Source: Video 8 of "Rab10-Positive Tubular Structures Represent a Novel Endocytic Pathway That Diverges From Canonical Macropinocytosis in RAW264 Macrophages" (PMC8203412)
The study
The authors film live RAW264 mouse macrophages carrying photoactivatable Rac1 (PA-Rac1), which blue light switches on and darkness switches off. Earlier work showed that Rac1 activation causes surface ruffling and unclosed macropinocytic cups, called premacropinosomes. They follow tagged Rab10, a small GTPase of membrane trafficking, alongside other proteins.

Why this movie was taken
It is part of a set comparing Rab10 with proteins that may work with it. EHD1 is a membrane-shaping protein known from recycling endosomes. Three panels show the same field: left, EGFP-EHD1 (green); middle, mCherry-Rab10 (red); right, merge (overlap yellow to orange). The colours report where the tagged proteins are. The accompanying text implies repeated PA-Rac1 ON-OFF cycling, but the caption does not state it for this movie; PA-Rac1 itself is not shown. Playback is ×80 real speed; no clock is printed and the frame interval is not given. Scale bar 5 µm.

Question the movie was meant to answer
Where is EHD1 relative to Rab10, on what kinds of structures does each appear, and how does this change over time?

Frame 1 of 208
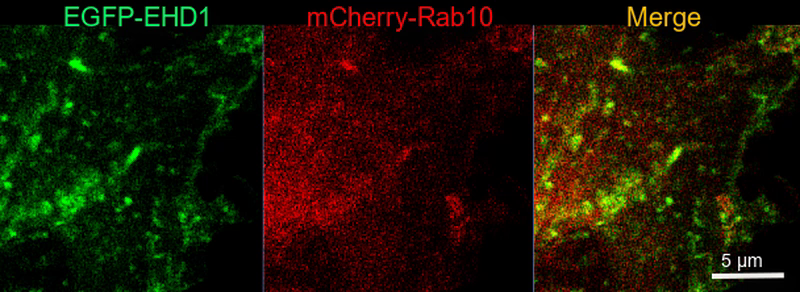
This is the thin peripheral part of a RAW264 macrophage, where the plasma membrane meets the cell's recycling membranes. Active Rac1 drives actin assembly that throws up ruffles, and sustained activity holds macropinocytic cups open as premacropinosomes; closure normally follows when Rac1 is switched off. Rab10, when GTP-bound, sits on membranes and recruits effectors, while its inactive form is largely held in the cytosol. EHD1 is an ATPase that oligomerises on curved membrane and, in other cells, shapes or cuts recycling tubules. The experiment asks whether the two share membranes as Rac1 activity changes.

At the start, EHD1 is already on many membranes: scattered puncta that are probably endosomes, a denser cluster deeper in the cell, two bright short rods and, faintly, the ruffled free margin. Rab10 is mostly diffuse, probably a cytosolic pool that is stronger where the cell is thicker. It is weakly enriched on both rods, so these may be short tubules carrying both proteins, and it forms a patch near the margin where it outweighs EHD1, perhaps on a ruffle or cup. Most EHD1 puncta show no clear Rab10 enrichment. Overlap is therefore selective so far, and one frame cannot reveal whether Rac1 is on.

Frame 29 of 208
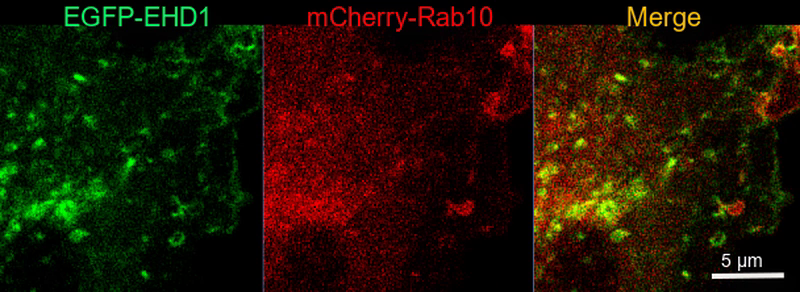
The macrophage is extending its edge and gathering Rab10 onto discrete peripheral membranes, as expected if Rac1 is active, though the illumination state is not shown. The EHD1-marked margin has moved outward into previously empty space. The early Rab10 patch rounded into a ring 1.5–2 µm across, then tightened into a compact body with a short inward projection. This makes a cup, probably a premacropinosome, more likely than a simple ruffle. Near the upper margin, two round spaces poor in EHD1 opened between EHD1-marked membranes, probably new cups. Rab10 so far sits only in patches beside them, so these cups seem to take shape before Rab10 coats them.

EHD1 is weaker on the first Rab10-rich body and concentrates on its inward side, overlapping the projection. One possibility is that EHD1 binds the curved neck or an emerging tubule. Deeper in, and near the cup, EHD1 also outlines small rings without clear Rab10 enrichment, probably vacuoles or endosomes of a separate population. Both rods persist with less Rab10, though a weak Rab10 spot still marks the outlying one.

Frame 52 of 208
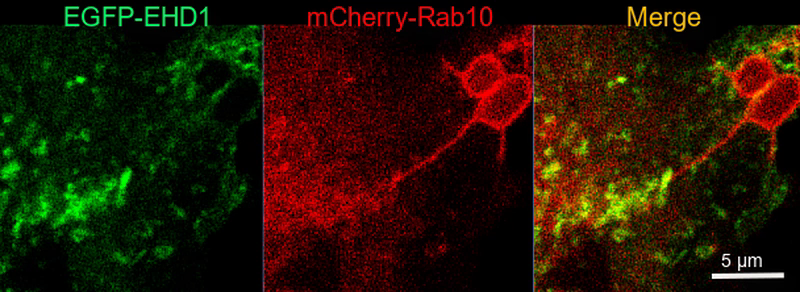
The macrophage has coated its two upper cups with Rab10, making adjoining compartments roughly 3–4 µm across that now send out tubules. The cups were already visible as EHD1-outlined, EHD1-poor spaces, so Rab10 was recruited to formed compartments, probably from the cytosol: it marked them unevenly, then became strong around the whole rim. They are likely premacropinosomes, though whether they are still open to the outside is not resolved. A small third compartment between them appeared in one image and was lost, by fusion or collapse.

One thin Rab10 process formed early. Later the lower compartment drew out to a point, from which a tubule about 7 µm long shot inward between two successive images, with a shorter one along the margin. Such fast, straight growth suggests motor pulling along microtubules, which are not labelled here; another movie of this study shows Rab10 tubules running along labelled microtubules.

EHD1 is sparse on most of the rims and on the long tubule, but lines the wall the two compartments share and overlaps the early process. The long tubule reaches the EHD1 rod deeper in, but contact or fusion is unproven. Rab10 has faded from the earlier small cup, so its association is transient.

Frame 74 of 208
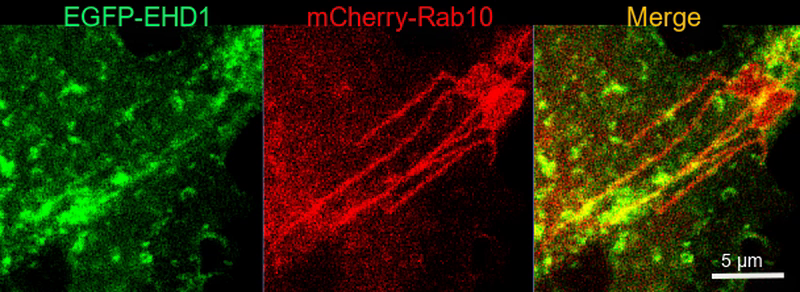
The macrophage is now converting its Rab10-coated compartments into a bundle of tubules. The upper compartment crumpled, sprouted short spikes and lost its round outline, while the lower one sent out a second process beside the first and later shrank. At least five roughly parallel Rab10 tubules now run inward, some over 10 µm long, toward the EHD1-rich cluster. Tubulation probably draws membrane from the shrinking compartments, which may also be losing fluid. The shared direction strengthens the case for microtubule tracks.

EHD1 joins late and unevenly. Its rod shortened into a compact body where the first tubule ended, and Rab10 accumulated there. The tubule then extended past this body, so it was not a fixed endpoint. A faint EHD1 line appeared along that tubule and strengthened from the body outward, and EHD1 now marks several tubules, most strongly deeper in. This order suggests that EHD1 stabilises or remodels existing tubules rather than starting them. In the latest image diffuse EHD1 signal nearly tripled across the field, with a smaller rise in Rab10; that is probably a change in acquisition, so the line's appearance beforehand is the better evidence, and weak earlier EHD1 could have been missed.

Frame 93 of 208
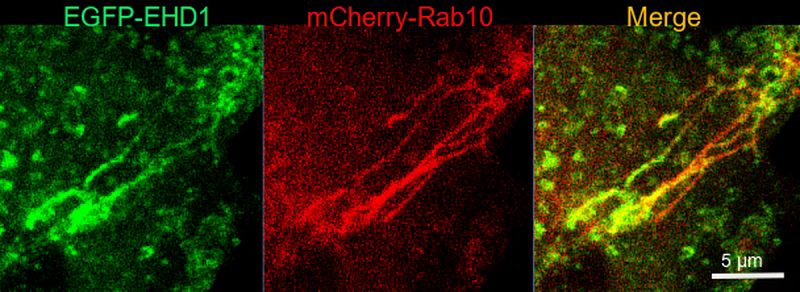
The macrophage has nearly used up its Rab10-coated compartments: the two bodies shrank progressively into a web of thin junctions while the tubules persisted. This fits membrane passing into tubules, though fluid loss or flow back to the plasma membrane could contribute. The lower tubules drew together into a thick bundle, perhaps by sharing or zippering tracks.

EHD1 is now strong on the inner parts of the tubules, next to its deep cluster, and weaker toward the old compartments. Along the second tubule EHD1 rose while Rab10 faded, whereas the main bundle kept both. The coat is therefore probably maturing tubule by tubule; bleaching alone would not explain such uneven loss. The uppermost tubule retracted by 2–3 µm, then its inner end thickened into an EHD1-positive body as its shaft weakened. EHD1-assisted scission is possible, but no separation is resolved. Meanwhile the cell margin spread into gaps above and below, so the edge remains active; Rac1's state is still unknown.

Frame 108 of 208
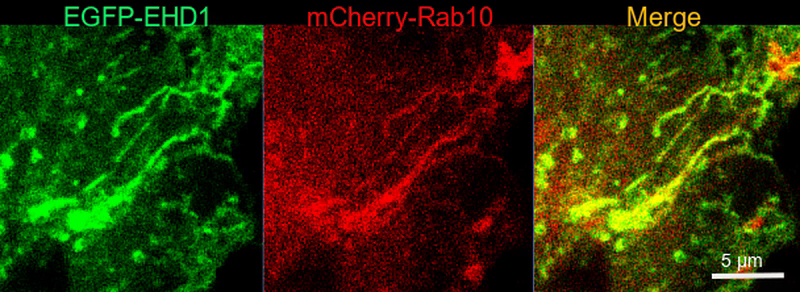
The tubules are exchanging their coat: EHD1 spreads outward along their shafts while Rab10 comes off, the order already seen on the second tubule. EHD1, first strong only near the deep cluster, now follows the main bundle and uppermost tubule almost to the old compartments, where Rab10 is thin and patchy. Rab10 probably returns to the cytosol after GTP hydrolysis, while EHD1 assembles on the curved membrane left behind; bleaching may add to the fading.

The second tubule developed a gap in EHD1 between its inner stretch and a straight outer segment, and the gap persists. This could be scission, but an uncoated, thin or out-of-focus stretch would look the same. The uppermost tubule instead regained a continuous EHD1 shaft, which weakens my earlier suggestion that it was being cut.

Meanwhile Rab10 built up strongly in an EHD1-poor patch at the upper margin, with smaller ones at the lower edge. These may be new ruffles or cups, suggesting another round of recruitment.

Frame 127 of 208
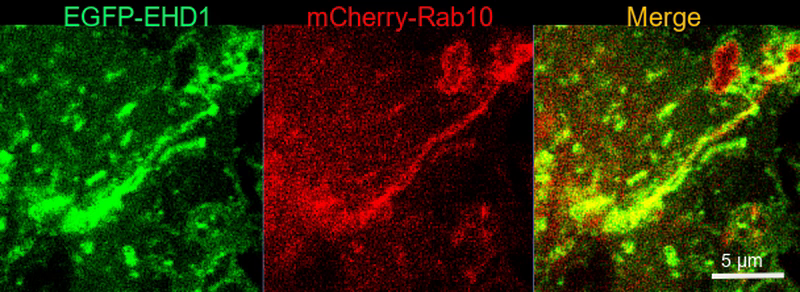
The macrophage is breaking up its older tubules while loading Rab10 onto new membranes. The uppermost tubule lost its continuous EHD1 shaft and left a short, thick rod, and the second tubule likewise broke down to short EHD1-positive pieces. This revives scission, which I had doubted for the uppermost tubule. EHD1 is an ATPase that could help cut, but uncoating or shafts leaving focus could also contribute; a trace of Rab10 still runs along the uppermost tubule's old line. A lower branch of the bundle lost much of its Rab10 and its thin link toward the margin, and now ends bluntly but EHD1-rich.

Meanwhile a Rab10 line strengthened between the bundle and the marginal patch, and EHD1 then spread along much of it, repeating the Rab10-before-EHD1 order. Nearby, Rab10 rapidly coated a compartment about 3–4 µm long that was already visible as an EHD1-poor void, so recruitment followed its formation, as with the first two compartments. It is probably a new premacropinosome. New Rab10 recruitment also means bleaching cannot alone explain its loss from old tubules.

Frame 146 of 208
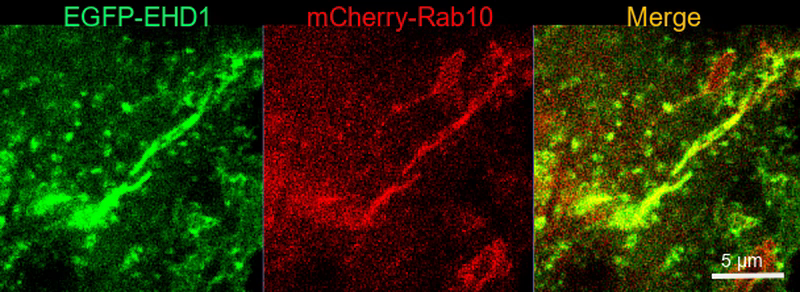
The new macropinocytic compartment is repeating the earlier sequence: Rab10 coating, tubulation, then loss of coat. It smoothed into a tapered oval, and a thin Rab10 tubule about 3.5 µm long appeared from its pointed end between two images; the compartment then narrowed and its Rab10 faded. EHD1 stayed sparse on its rim and most of the tubule. The tubule runs along the line of the old uppermost tubule and ends at the EHD1 rod that tubule left, which then rounded into a compact body. A new tubule may have followed the same track to the rod, or Rab10 may have re-coated a thin membrane link that had never been cut. The second possibility weakens the case for scission of the uppermost tubule.

EHD1 now covers nearly the whole main tubule alongside remaining Rab10. The EHD1-rich, Rab10-poor lower branch developed a gap, and its outer piece shortened and almost vanished. This is the clearest evidence yet for scission, though EHD1's role in cutting is untested. The main bundle also now looks offset partway along, through breakage or two tubules lying side by side.

At the lower edge, Rab10 assembled into an EHD1-poor ring about 3 µm across, probably another cup, while the upper marginal patch lost Rab10.

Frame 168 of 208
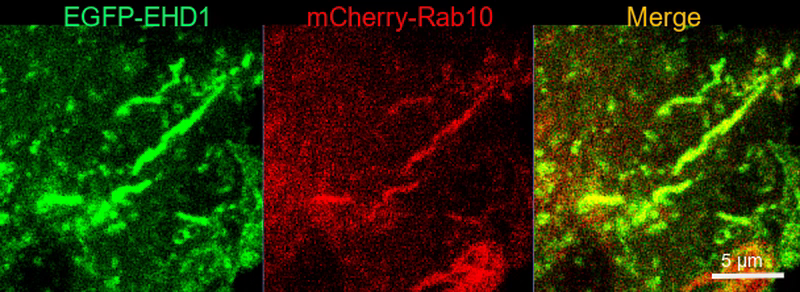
The newest tubule has now completed the exchange seen before. Its shaft was only faintly EHD1-positive at first, then became coated from the inner body to the compartment's remnant between two successive images, slightly more strongly near the body; the coat later evened out. Loading was too fast to show a direction, so either supply from the EHD1-rich body or recruitment from the cytosol all along the shaft would fit. The compartment meanwhile collapsed, and Rab10 thinned, first at its outer end.

The main bundle now resolves into two separate tubules with slightly overlapping ends, and the gap widened a little. Old breakage or two neighbours parting both fit. Its outermost stretch broke into EHD1 puncta, probably vesiculation. The deep EHD1 cluster also loosened into puncta and a distinct rod carrying Rab10, so Rab10 can persist on EHD1-rich membrane. Near the lower margin, an EHD1-outlined compartment with weak Rab10 finished flattening into an EHD1-rich rod about 2 µm long, so compartments as well as tubules can end EHD1-rich.

At the lower edge, the Rab10 ring strengthened, filled in and spread to over 5 µm, lately with an inward extension. EHD1, sparse there at first, has begun to rise within it. This is probably an enlarging cup or folded ruffle.

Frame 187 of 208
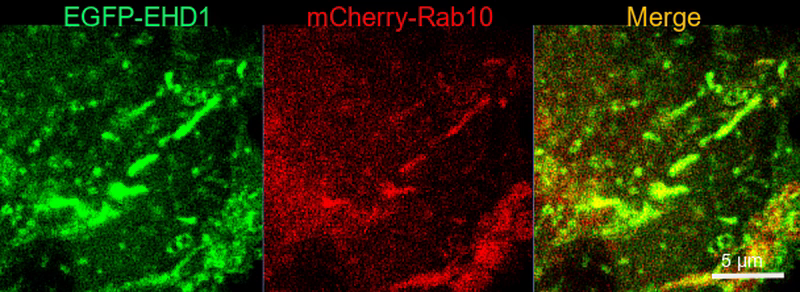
The main tubule is being cut into shorter carriers, giving the strongest sign of scission so far. A stretch a little over 2 µm from its inner end thinned first, then a gap opened and widened, leaving an inner rod about 2 µm long. EHD1 and Rab10 were both lost at the gap but remain on the pieces either side, so uncoating of one protein cannot explain it, though a thin, dim membrane link could persist. On reconstituted tubes, EHD1 with ATP swells the membrane it coats and thins the stretches between until narrow tubes break (PMC6281616), which fits this pattern. The outer piece is now narrowing at its inner end, perhaps a second cut. The neighbouring inner tubule also separated into a compact body and deeper EHD1-rich membrane. EHD1 is positioned to promote cutting, but its presence does not prove that it does.

The newest tubule lost its continuous EHD1 shaft, leaving faint pieces, so full EHD1 coating again preceded breakdown.

At the lower margin, the Rab10 patch spread into a broad band along the edge, probably folded ruffles. EHD1 kept rising there and is now mottled through much of it, so new Rab10 membranes do not always stay EHD1-poor; stacked membrane could raise both signals.

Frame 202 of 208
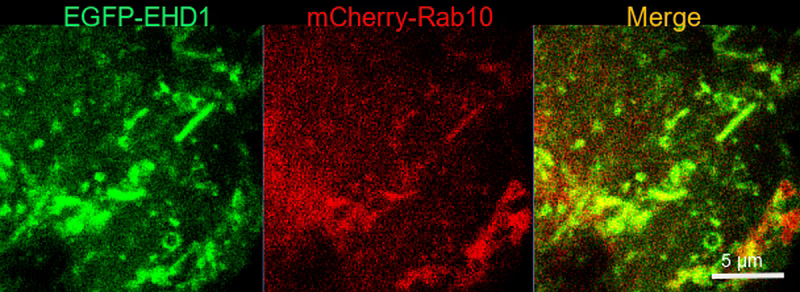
The pieces of the main tubule now behave independently, which strengthens the case for scission. The inner rod bends into a hook and shifts toward the EHD1-rich body beside the deep cluster, close enough to touch it, while the outer piece stays straight. The rod may be released from its track and joining recycling membranes, though fusion is unproven. Its Rab10 weakens to a hazy patch, still slightly above the surroundings, while EHD1 stays strong, so the coat exchange is under way but incomplete.

The second cut I suggested is not confirmed: the thin inner end vanished, leaving a blunt-ended rod without a clear separate fragment, so retraction or uncoating fits equally well.

At the lower margin, the ruffled band shrinks to about half its Rab10-rich area and breaks up. EHD1 retreats into patches while Rab10 stays concentrated at the outer edge, so their mixing there was partial and short-lived. Nearby, EHD1 outlines a rounder vacuole about 1.3 µm wide with little Rab10. Lines carrying both proteins extend at the upper margin, probably new ruffles.

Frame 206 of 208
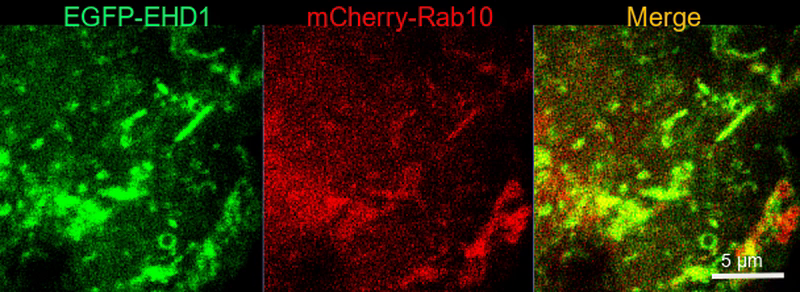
The hooked inner piece of the main tubule is losing its tubular form where it meets the EHD1-rich body beside the deep cluster. Its bright shaft becomes two small lumps, with hazier EHD1 extending down to that body. This fits a released carrier joining or docking on recycling membrane, but breakup or tilting out of focus could look the same, and the change spans only two successive images. A weak Rab10 patch remains over it.

The outer piece is little changed: it still carries strong EHD1 and weaker Rab10 and shows no visible fragment, so a second cut remains unproven. The EHD1-lined vacuole keeps its size and stays Rab10-poor, probably a separate compartment.

At the lower margin, Rab10 remains concentrated in ruffle-like membrane while EHD1 is more mottled. The two proteins therefore still favour different stages: Rab10 on new peripheral membranes, EHD1 on older tubules and recycling membranes, with overlap mainly during the handover.

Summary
Rab10 marks newly formed peripheral membranes of this macrophage, whereas EHD1 mainly marks endosomes, deeper membranes and ageing tubules. Times are frame numbers because the interval is unknown; a new image comes only every 3–4 frames. Rab10 was mostly diffuse at frame 1, then gathered on a small cup by 29 and coated two already outlined compartments, probable premacropinosomes 3–4 µm across, by 52. These sent tubules inward, some over 10 µm long by 74, and shrank as the tubules persisted, suggesting that membrane passed into them. Between 74 and 108 EHD1 spread along the tubules, from the deep cluster outward, while Rab10 faded unevenly. Older tubules were breaking up by 127, when Rab10 coated a new compartment. Its tubule, present by 146, gained EHD1 along its whole length by 149. The main bundle was two separate tubules by 168; one then divided between 168 and 187, probably by scission. Rab10 meanwhile built up on lower marginal ruffles or cups. Renewed recruitment fits Rac1 cycling, but Rac1's state was never visible.

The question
The movie answers this partly. Distribution and order are fairly clear; function is not. Rab10 appears on cups or ruffles, premacropinosome-like compartments and new tubules (frames 52, 74, 127). EHD1 occupies puncta, small vacuoles, the deep cluster and older tubules, and is usually sparse on compartment rims. They overlap most on tubules during handover: Rab10 dominates many shafts at 74, both mark the main bundle at 127, and EHD1 outlasts Rab10 on the newer tubule at 168. In a companion movie EHBP1, which can recruit both Rab8-family GTPases and EHD1/2 (PMC7442826), shares rims and tubules with Rab10, so EHD1's lateness is not a property of every Rab10-linked protein. Exceptions are weak Rab10 on EHD1 rods at frame 1, an EHD1-outlined lower compartment that carried some Rab10 before flattening (about 119–149), and the mixed lower margin at 187. EHD1 signal jumped across the field at 74, probably an acquisition change, so weak EHD1 on the first tubules may have been missed; the newer tubule repeats the order well after that step. Overlap does not show binding, and missing Rac1 timing leaves light-dependence unresolved.

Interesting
1. EHD1 strengthened outward along the first tubule from an EHD1-rich body (59–71) and along the second from the deep cluster (74–101). Contact with EHD1-rich membrane may seed or deliver it. The newest tubule was coated too fast to show direction (146–149). I am moderately sure of the direction on the older tubules but unsure of the cause. Faster imaging, and photobleaching EHD1 on the body or shaft, could separate delivery from cytosolic recruitment.

2. Extensive EHD1 coating preceded breakup of several tubules. EHD1 may promote scission, as it does on narrow reconstituted tubes (PMC6281616), or merely mark mature tubules. Falling Rab10 might also permit cutting: at Salmonella entry sites, Rab10 removal promotes scission through dynamin-2 (PMC8339009). I am fairly confident of the order and of one division (187), but have low confidence in causation. One apparent break may not be real, because Rab10 later marked the same line (134). EHD1 depletion, rescue with ATPase-defective EHD1 and a membrane label would test this.

3. Rab10 coated three compartments already visible as EHD1-poor voids (two between 29 and 41, one between 116 and 127). Recruitment may therefore respond to compartment state, such as lipids, rather than build the cup. I am fairly sure of the order, less of the cause. Membrane, phosphoinositide and extracellular-dye imaging, combined with timed Rac1 switching and Rab10 depletion, could test this.

